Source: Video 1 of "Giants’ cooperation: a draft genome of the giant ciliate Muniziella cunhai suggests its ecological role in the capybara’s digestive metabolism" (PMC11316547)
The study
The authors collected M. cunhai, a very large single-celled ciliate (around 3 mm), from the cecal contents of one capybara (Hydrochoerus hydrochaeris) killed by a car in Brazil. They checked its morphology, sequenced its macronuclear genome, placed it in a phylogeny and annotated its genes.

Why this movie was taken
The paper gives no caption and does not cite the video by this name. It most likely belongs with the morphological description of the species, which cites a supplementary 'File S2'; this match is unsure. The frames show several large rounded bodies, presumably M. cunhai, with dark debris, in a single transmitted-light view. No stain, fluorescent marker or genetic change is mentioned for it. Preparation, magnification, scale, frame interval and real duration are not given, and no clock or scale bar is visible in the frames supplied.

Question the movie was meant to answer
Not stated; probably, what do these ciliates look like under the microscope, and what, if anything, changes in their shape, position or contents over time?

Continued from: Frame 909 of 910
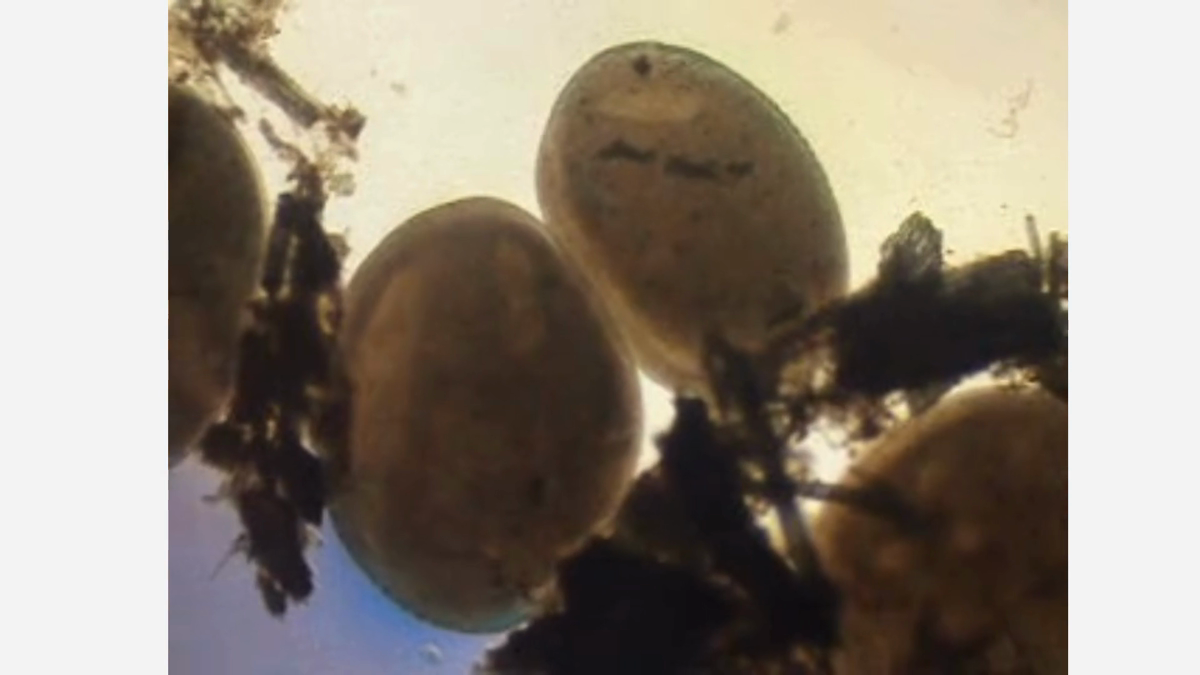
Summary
The large ovoid cells, presumably *Muniziella cunhai*, are ciliates with a shape-holding cortex around dense, granular cytoplasm that contains dark inclusions, probably ingested plant fragments. Two whole cells touch or overlap among plant fibres, and neither swims free, yet both roll about their long axes. The upper cell carries one surface projection round: a knob beside the lower cell (tallest near frame 59), a cone on the opposite side (306), the knob again (529) and the cone again (768). This gives about 465 frames per turn and nearly two turns. Fine granules cross in both directions at once, as near and far faces should, so rocking is unlikely. The lower cell turns more slowly: its dark inclusion swings to one flank by about 470 and to the other by about 820, very roughly 700–750 frames per turn. Regular teeth travel quickly along the margins, most clearly at 331–361, 541–630 and 811–845 in the upper cell. They fit metachronal waves of beating cilia, the likely motor, although single cilia are not resolved. Visible margins stay unbroken.

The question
The movie answers the probable question well in part. It shows large, smooth, egg-shaped cells with granular contents, a pale region near one end of the upper cell, dark inclusions and a long cortical ridge rising to a blunt cone. Profile and apparent arrangement of contents change because the cells roll while contact and fibres probably hold them. The light and the shared drift of the sample also vary, without biological meaning. The movie does not identify the mouth or nuclei, and without scale or timing it gives neither size, speed nor beat frequency.

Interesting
1. The upper cell's projection returns on alternate sides every half turn, in fixed order with the dark spot, so it is almost certainly a permanent ridge or lip. The crescent runs along most of the cell; pycnotrichid ciliates have a vestibular groove at least half the body long [PMC3610628], so a lip of such a groove is a reasonable guess. Scanning electron microscopy would test it.

2. The dark spot keeps step with the projection over nearly two turns, but the central inclusions do not: at matching phases they form two stacked bars near frame 47, yet an oblique bar and a separate arm near 521. Slow cytoplasmic flow has probably rearranged the food relative to the cortex; moderate confidence, since tilt could contribute. Three-dimensional imaging of fluorescent food particles would test this.

3. The margin waves, spaced at about 4% of the cell's length, are stronger than any change in a strip just inside the cell and absent on plant debris; sure that they travel, fairly sure that they are ciliary. High-speed imaging at known scale would give direction and beat frequency.

4. The pale region stays near the dark spot and looks like a streak or a broad lens, as a flattened persistent structure would from different angles. It could be a nucleus, a vacuole or part of the oral cavity; sure that it persists, unsure what it is. DNA staining and labelled food would distinguish these.

